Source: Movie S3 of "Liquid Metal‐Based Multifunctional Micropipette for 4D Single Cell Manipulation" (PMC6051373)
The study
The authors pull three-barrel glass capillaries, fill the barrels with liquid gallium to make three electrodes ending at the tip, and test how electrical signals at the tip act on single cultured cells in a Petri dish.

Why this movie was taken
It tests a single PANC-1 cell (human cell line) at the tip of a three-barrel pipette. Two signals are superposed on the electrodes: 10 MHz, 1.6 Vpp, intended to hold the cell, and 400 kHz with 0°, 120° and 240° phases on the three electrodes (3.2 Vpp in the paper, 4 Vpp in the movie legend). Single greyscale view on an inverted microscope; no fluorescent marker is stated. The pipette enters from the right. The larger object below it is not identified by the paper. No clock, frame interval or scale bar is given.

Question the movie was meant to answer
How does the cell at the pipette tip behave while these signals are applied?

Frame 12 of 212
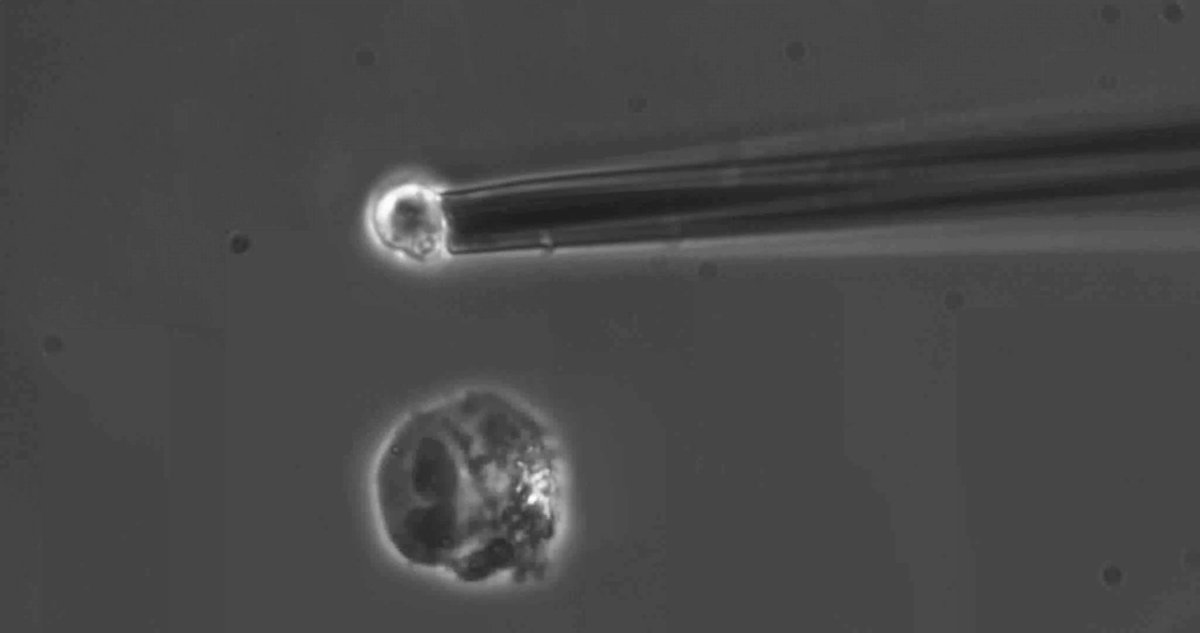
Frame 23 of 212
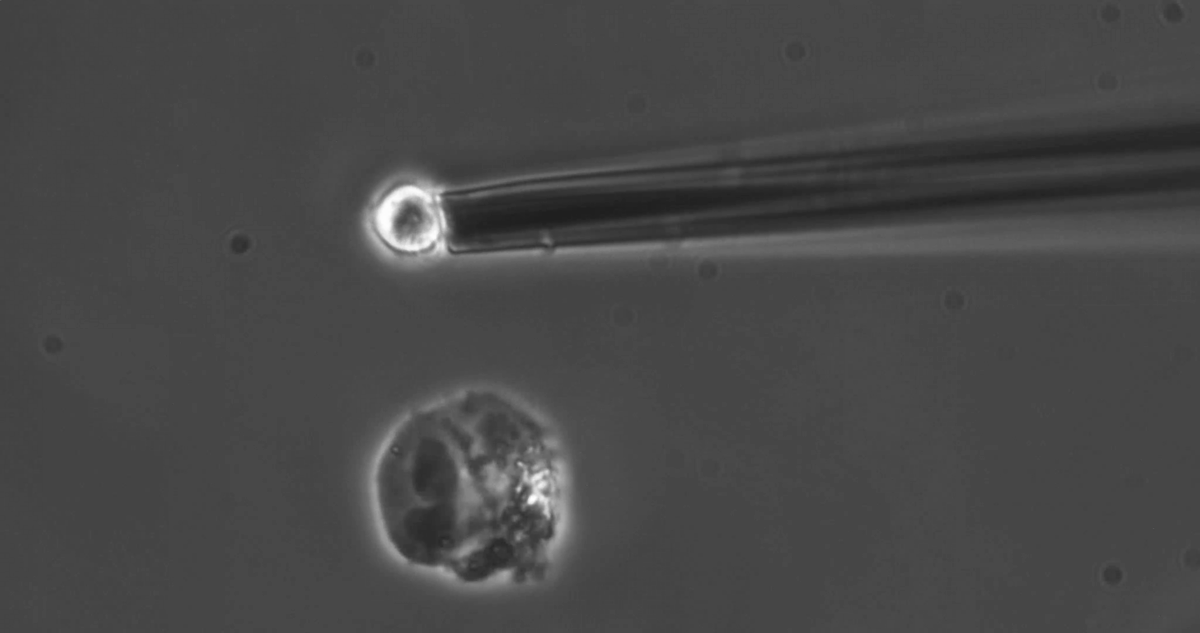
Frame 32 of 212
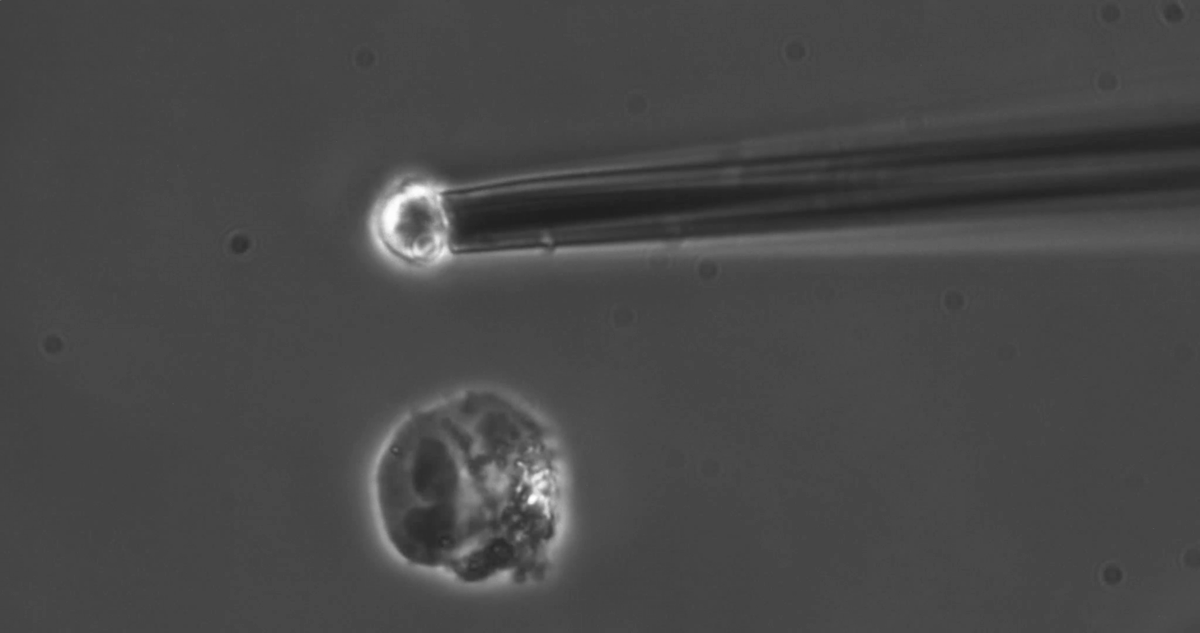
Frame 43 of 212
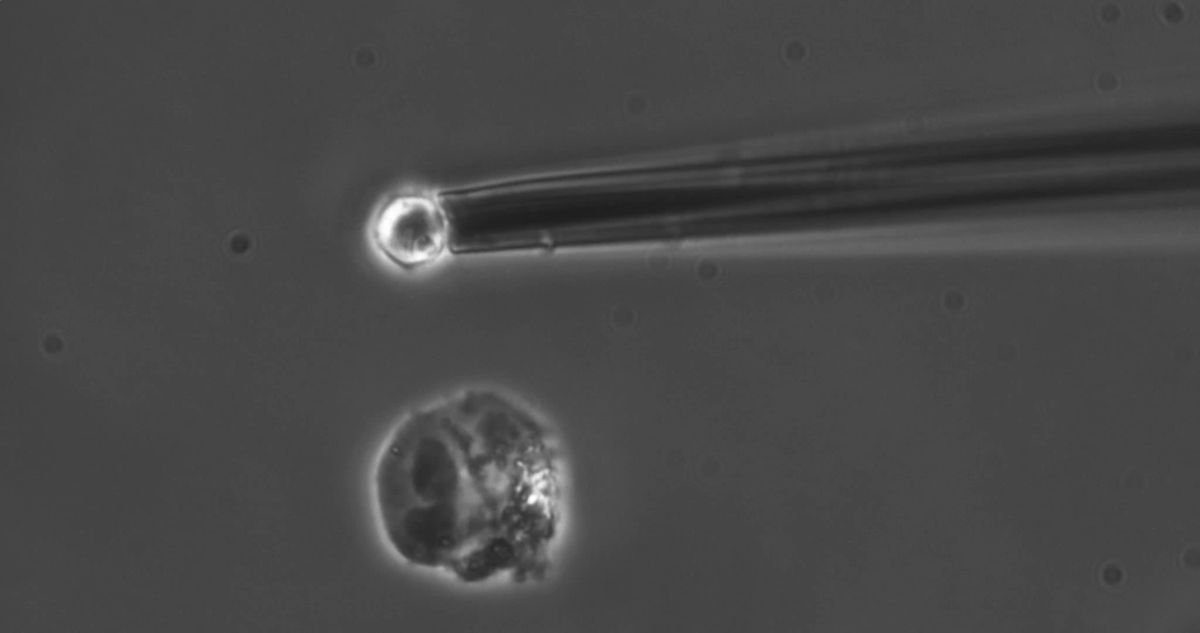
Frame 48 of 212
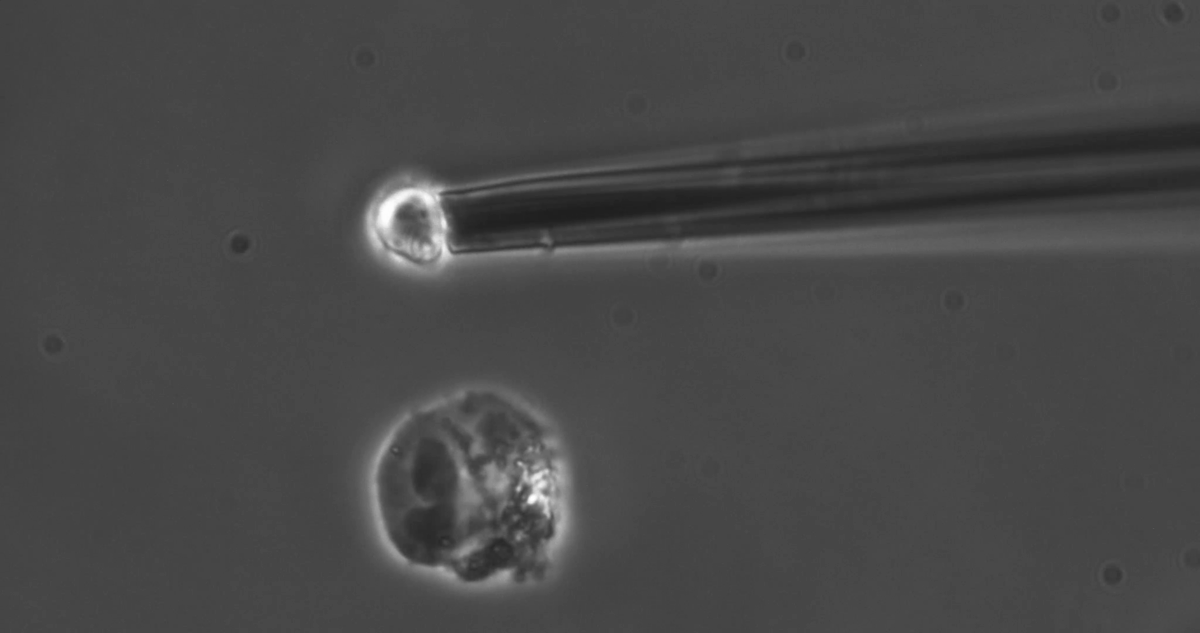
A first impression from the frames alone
The cell spins mainly in the image plane, not about the pipette's long axis. Seen: outline structures leave the glass along the lower edge, pass the free side and return to the glass along the upper edge, in the same order on six knob passes. Known: a rotating field drives spin in the plane in which it rotates; on the axis of three symmetric electrodes facing the cell, that plane is roughly the end face, so a roll about the pipette's axis would be expected. Inference: the three phases may act more like a travelling wave across the end face, if the barrels lie nearly side by side in this view, if one electrode couples poorly, or if the cell sits off-axis. A steeply sloping pipette could also bring its axis closer to the line of sight. Torque from local fluid flow is another possibility.

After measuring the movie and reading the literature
Pipette-held cell: spin axis probably tilted
In one movie of one cell held at a three-electrode pipette tip, features slide clockwise round the outline, so the cell is not simply rolling about a level pipette as the paper draws it; the spin axis looks tilted, but by how much, and why, the movie cannot say.

What cannot be tested comes first. This is one cell in one movie, with no depth information, stated pipette slope, field-off period, reversed phase or tracer particles. The true 3D axis and the cause of the spin stay open. The other two movies are DEP-only.

The paper says the held cell rolls about the pipette's axis and draws that axis on Fig 6b. The first reader said it spins mainly in the image plane.

The motion is real. Features run clockwise round the outline: away from the glass below, past the free side, back along the top. The sign holds in 5 of 5 recurrence cycles. A static neighbour gives zero by the same measurement and the tip barely moves. In the one knob pass of six that tracked cleanly, the knob slid 40 pixels away from the glass. Simulated pure roll about a level pipette gives almost no such circulation. So the axis drawn in the paper is at best incomplete for this cell, unless the pipette slopes more than its fairly sharp shaft suggests.

'Mainly in the image plane' is not established. The outline turns only 79-126 degrees per cycle in 5 of 5 cycles, against about 330 for simulated in-plane spin, and rim flow is about a third of that expected or less. Some features near the middle move up while others move down. These favour a strongly tilted axis.

Other measurements point the other way. Clockwise frames are more constant than simulations at large tilt give. Flow at the centre is weak, the vortex lies close to the cell centre, and the clean knob stays near the outline. Halo and decorrelation lower the measured rates. The full-turn assumption is also imperfect: frame 15 resembles frame 183, off cycle, and frame 50 is not matched late in the movie. I therefore give a wide tilt, about 20-75 degrees from the line of sight, 75% for an oblique axis, and leave about 30% for a mainly in-plane spin, which overlaps it.

The cause is untested: an off-centre cell, unequal electrodes, contact, pipette slope or fluid flow would each serve. That electrode geometry and cell position set the axis is known from chip electrorotation (PMC6190350). What is left as new is a small correction to one figure's axis, from one cell.

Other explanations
1. Mainly in-plane spin, as the first reader wrote (axis within about 30 deg of the line of sight; overlaps the low end of the oblique range). For: one-way vortex near the cell centre, weak central flow, 98-100% clockwise frames, one clean knob staying near the outline. Against: outline rotation far below a full turn in 5 of 5 cycles, streaks in both directions near the centre; both have the weaknesses named above. About 30%.
2. Pure roll about a level pipette, as the paper draws it. For: low rim rate. Against: simulated roll gives 2-13 deg per cycle against 79-126 (5 of 5), and the clean knob pass (1 of 1 that tracked) moves 40 px along the pipette direction. About 4%.
3. True roll about a sloping pipette, which would look oblique and leave the paper correct. For: slope is not stated. Against: shaft edge gradient falls only from 13.6 (x=460) to 9.0 (x=700) and 3.6 (x=940), whereas the Movie S1 shaft blurs at once; no z-calibration, so a slope is not excluded. About 20%, or a part contribution.
4. Fluid-flow torque (electro-osmotic or electrothermal). For: electrode-flow vortices can rotate cells. Against: nothing measured either way; no tracers or field-off period. About 15% as main driver.
5. Artefact (drift, focus, repeated frames). Against: static neighbour and tip, continuous frame differences. Below 2%. Frames 1-8 are compression-damaged.
These overlap and do not sum to 100.

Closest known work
Nearest opened apart from the source: PMC6190350 (passages), a chip where the axis is chosen by which side-wall and bottom electrodes carry the phases, and off-centre cells are described as rotating unstably. Same: axis set by 3D electrode geometry and cell position. Differs: deliberate axis choice in a chamber, not a cell stuck to a probe tip. 
PMC6051373 (source, opened): same movie, axis assigned to the pipette, not measured. 
PMC6771916 (opened): DEP-held cells rotated between pillar electrodes; the words searched returned no axis-tilt passage. 
PMC10968096 (passages): electro-osmotic vortices rotate cells; relevant to rival 4. 
PMC6190253, PMC7143223: search openings only. 
Left as new: only that the axis drawn for this one cell looks incomplete. Seven searches of titles and abstracts found no such remark for a three-barrel pipette; that is a limited search.

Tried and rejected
Blob tracking of knobs: 1 of 6 bottom passes usable; others drift or reverse sign. Lag-3 outline sums: unstable, -152 to +28. First flow maps capped at 6 px/frame, repeated at 10 px with simulated controls. Directional power by row and column: sign agrees with an oblique axis in most outer lines, but amplitudes are weak and noise-dependent. Pipette slope from edge blur: qualitative only. DEP-only movies as no-rotation controls: other cell, view and slope, contact only near the end. A single tilt of 45-75 deg, given in my first draft, was withdrawn because several measures point lower.

